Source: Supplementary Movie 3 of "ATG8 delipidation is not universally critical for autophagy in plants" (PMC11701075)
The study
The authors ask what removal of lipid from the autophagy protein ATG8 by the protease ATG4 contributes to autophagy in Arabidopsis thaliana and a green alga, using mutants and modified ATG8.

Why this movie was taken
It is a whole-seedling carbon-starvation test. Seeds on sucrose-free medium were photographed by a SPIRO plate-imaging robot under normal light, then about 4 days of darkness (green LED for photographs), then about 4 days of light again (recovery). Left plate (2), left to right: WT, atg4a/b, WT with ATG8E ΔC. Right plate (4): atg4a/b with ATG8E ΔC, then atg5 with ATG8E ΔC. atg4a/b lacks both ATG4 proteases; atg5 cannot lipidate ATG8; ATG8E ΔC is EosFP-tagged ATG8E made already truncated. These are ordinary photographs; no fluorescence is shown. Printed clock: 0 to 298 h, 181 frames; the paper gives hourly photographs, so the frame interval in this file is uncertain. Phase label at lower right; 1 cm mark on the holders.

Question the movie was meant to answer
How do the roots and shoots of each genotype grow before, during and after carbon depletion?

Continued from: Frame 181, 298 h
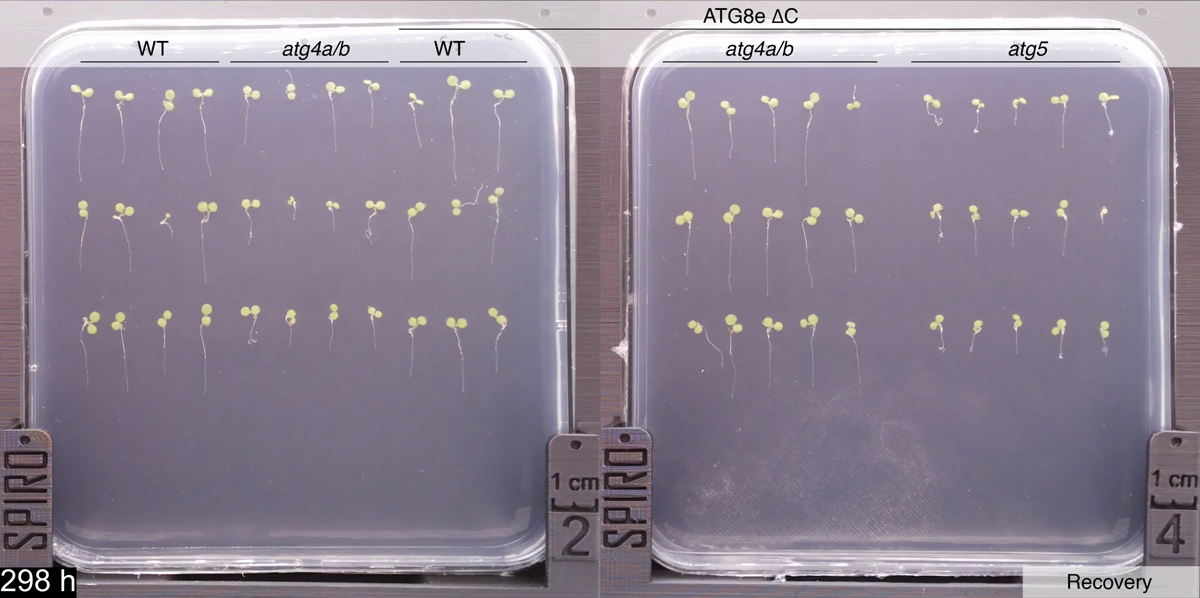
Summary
Arabidopsis seedlings live first on seed reserves, then on photosynthesis. All five genotypes germinated from about 31 h, formed downward roots and had opened cotyledons by 69 h, so early growth needed neither ATG4 nor ATG8 lipidation. Once continuous darkness began (by 96 h), root growth stopped in every line, including WT, probably because low sugar restrained the meristems. Many WT shoots, with or without ATG8E ΔC, still bent or rose a little in the dark; atg4a/b and atg5 shoots hardly moved.

Recovery, from 191 h, separated the lines. Cotyledons began to enlarge by about 213 h, and root regrowth was clear by 229 h in both WT groups and in atg4a/b with ATG8E ΔC alike. By 298 h nearly all WT roots had gained 5 to 10 mm (median about 6.5) and those of atg4a/b with ATG8E ΔC 6 to 10 mm (about 7.5). atg4a/b gained 0 to 6 mm (about 2) and atg5 with ATG8E ΔC 0 to 5 mm (about 1). Autophagy during starvation probably recycles cell contents, keeping meristems and chloroplasts able to restart, but it was not imaged here.

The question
The movie answers the growth question clearly for roots and largely for shoots. All genotypes grew before darkness (69 h) and their roots paused during it (134 h). Comparing 191 with 298 h, both WT groups and atg4a/b with ATG8E ΔC regrew strongly, atg4a/b and atg5 with ATG8E ΔC weakly. Cotyledons reached nearly three times their starting area in the strong lines and about twice in the weak ones, ending similarly green.

The mechanism is only partly answered. Rescue of atg4a/b by pre-trimmed ATG8E suggests that ATG4-dependent delipidation is dispensable for this recovery. Seedling numbers are small, one WT seedling stayed stunted, three roots lifted off the agar, and there is no atg5 without the construct or always-lit plate. In the paper's companion nitrogen movie, however, all five genotypes grew similar roots on control medium, so the weak regrowth is not a general growth defect.

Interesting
First, loss of the pathway did not stop every root: six of fifteen atg5 roots gained 2 to 5 mm, overlapping with atg4a/b, and the two lines cannot be firmly separated here. Residual autophagy through naturally exposed ATG8H or ATG8I could help atg4a/b (ATG8H alone restores carbon-starvation tolerance to plants lacking all ATG8s, PMC12450472) but should not help atg5. Larger cohorts, flux assays and removal of both genes would test this.

Second, several atg5 roots and three atg4a/b roots curled near the tip during recovery, while WT and rescued roots grew straight. One atg5 root added nearly 3 mm of curled length with almost no downward advance. The curling is fairly certain; weak penetration of the agar or damaged tip cells are guesses. Microscopy with viability and cell-cycle markers, plus sucrose during recovery, would separate these.

Third, the dark shoot movement was seen in 14 of 20 WT seedlings across both WT groups but in only 3 of 41 seedlings of the other lines, and ATG8E ΔC did not restore it in atg4a/b. The difference is fairly certain, its cause open: limited fuel, seed batch or an ATG4 role that the construct does not replace. Hypocotyl lengths in darkness with and without sucrose would tell.

